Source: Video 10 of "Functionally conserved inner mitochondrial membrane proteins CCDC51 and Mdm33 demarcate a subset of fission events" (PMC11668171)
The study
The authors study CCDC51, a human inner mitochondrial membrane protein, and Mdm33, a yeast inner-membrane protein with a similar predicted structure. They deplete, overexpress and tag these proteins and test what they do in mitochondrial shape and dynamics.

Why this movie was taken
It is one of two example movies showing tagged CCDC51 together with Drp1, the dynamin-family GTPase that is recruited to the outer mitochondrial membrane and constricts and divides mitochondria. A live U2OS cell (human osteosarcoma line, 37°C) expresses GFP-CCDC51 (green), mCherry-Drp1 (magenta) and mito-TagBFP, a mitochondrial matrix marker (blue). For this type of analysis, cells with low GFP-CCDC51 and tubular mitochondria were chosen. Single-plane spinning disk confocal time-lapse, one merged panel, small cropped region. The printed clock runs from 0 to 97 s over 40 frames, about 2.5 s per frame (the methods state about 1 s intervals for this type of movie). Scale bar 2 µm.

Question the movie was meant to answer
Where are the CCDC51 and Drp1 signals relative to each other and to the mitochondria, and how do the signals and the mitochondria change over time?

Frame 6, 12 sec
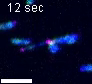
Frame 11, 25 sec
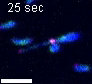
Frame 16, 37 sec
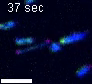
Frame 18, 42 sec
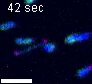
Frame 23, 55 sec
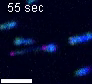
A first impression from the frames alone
CCDC51 and Drp1 go mainly to opposite daughters at the first cut, after CCDC51 has built up on the arm side. Seen: CCDC51 first overlaps Drp1 at the junction. From 25-30 s a separate bright CCDC51 patch appears on the arm's tapered base, a few tenths of a micron from the Drp1 focus. At 32 s CCDC51 lies in the neck and base, and at 37 s it forms a compact cap on the arm's new end. Most of the remaining Drp1 stays on the tubule/stub side. The cap spreads within about 5 s. Inference: inner-membrane CCDC51 may gather on one side of a constriction, perhaps as part of an inner-membrane or cristae remodelling step, and be released after the cut. An alternative is crowding of inner membrane into a tapered, matrix-poor end that then relaxes. At 35 s several mitochondria show CCDC51 displaced the same way, so that frame is unreliable. The 27 s patch and the 37 s cap are the stronger evidence.

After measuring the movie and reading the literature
CCDC51 patch stays on one daughter after fission
In one filmed split of a mitochondrion, a patch of the inner-membrane protein CCDC51 that had formed beside the cut stayed for about 10 seconds at the end of one daughter, while the outer division protein Drp1 was left on both ends, probably with more on the other daughter.

What cannot be tested comes first. No live second inner-membrane marker and no second scorable movie with Drp1 exist here, so specificity and mechanism stay open, and the two-protein claim rests on 1 of 1 event.

In Video 10 a branched mitochondrion is cut between a thick arm and a junction carrying a round stub and a thin tubule. CCDC51 and Drp1 overlap at the junction early on. From 25 to 30 s the brightest CCDC51 lies 0.6-0.7 µm to the arm side of Drp1, although a weaker focus remains under Drp1. Absolute green at the arm base rises from 60-91 to 106-118 over those frames while the blue matrix profile does not change, so before the cut this is more than thinning matrix dye. After the cut the green at the new end stays high until about 42 s and is flat by 45-47 s. It does not clearly rise further at the cut: a fixed-window green:blue ratio suggested that, but the blue thins there. The frame 16 peak exceeds other mitochondria; the 27 s peak does not, so chance patchiness is a serious rival.

The Drp1 half is overstated. One focus becomes two of similar raw peak brightness. The arm's share averages 0.47 uncorrected, 0.37 or 0.29 with two bleed estimates. Drp1 splits to both tips; a bias away from the arm is likely but depends on correction. The 35 s frame has displaced channels and should be ignored.

Among four other CCDC51 movies, the focus clearly stays on one daughter in two (Videos 7 and 8), disperses in one (Video 6) and cannot be scored in one (Video 9). All are author-chosen examples. The compact focus on a matrix-filled tip in Video 8 argues against crowding in tapered tips as a general cause; brighter TIMM50 at some foci in fixed cells keeps crowding alive.

The source paper prints this event in Fig. 5C and one-sided foci in Fig. 5B, and counts 18 of 28 foci as dissipating without giving the fate of the rest. Drp1 splitting to both tips is published, and uneven scaffold inheritance is known in vitro. What is left as new is a measured offset and daughter asymmetry in a single event: a lead for counting many divisions, not a finding.

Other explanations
(a) Chance patchiness that happened to lie at the arm base, about 25%. For: CCDC51 is patchy, frame 1 and 9-10 ratios are 1.35-1.55, and the 27 s peak is within other mitochondria's range. Against: three successive frames at 106-118 before the cut and a cap above all controls. (b) Crowding of inner membrane in a tapered tip, about 15%. For: blue thins at the new end, and TIMM50 and OMP25 are also brighter at some CCDC51 foci in fixed Drp1-KO cells. Against: before the cut green rises with no change in the blue profile, and the Video 8 focus stays compact on a matrix-filled tip. Not tested with a live marker. (c) Motion between sequential channels, about 5%: corrupts frame 15 and may sharpen frame 16, but not a patch lasting from frame 11 to 18. (d) GFP bleed into red makes the arm Drp1 look larger, or over-correction makes it look smaller; this limits the Drp1 half of the claim.

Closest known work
Nearest: PMC11668171 (source, opened), same event printed, dissipation counted; left as new is only the measured daughter asymmetry and the offset from Drp1 in one event. PMC13364638 (opened at passages): DRP1 splits to both daughter tips in roughly equal halves (3 traces); same splitting, here possibly unequal, and no CCDC51 there in the passages read. PMC6286342 (opened at passages): in vitro, Drp1 scaffold intact after 26 of 35 cuts and split in 9, so uneven Drp1 inheritance is expected; no inner-membrane protein in the passages read. PMC11423663 (opened at passages): yeast Atg44/Mdi1 accumulates at constriction sites; the passages read do not describe daughter inheritance. PMC5472732 and PMC4680886: abstracts only, on inner-compartment constriction and Mdm33 interactions.

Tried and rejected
Strict opposite segregation: rejected, arm keeps a mean 29-47% of two-tip Drp1 depending on correction. Build-up peaking at the cut and 12-15 s decay, from the fixed-window ratio of a check: withdrawn after edge alignment. The first edge tracker failed in frames 14 and 16 and was replaced; the answer depends on threshold, weaker at 80. The 27 s patch judged by peak alone is not beyond controls. Frame 15 rejected as evidence. Video 9 rejected as a replicate: cut time unclear. Video 6 speaks against retention as a rule. Left-rod half-end G/B null reached 1.45 (95% 1.27, n = 80), but it is not edge-matched to the arm, so it is only a rough guide.

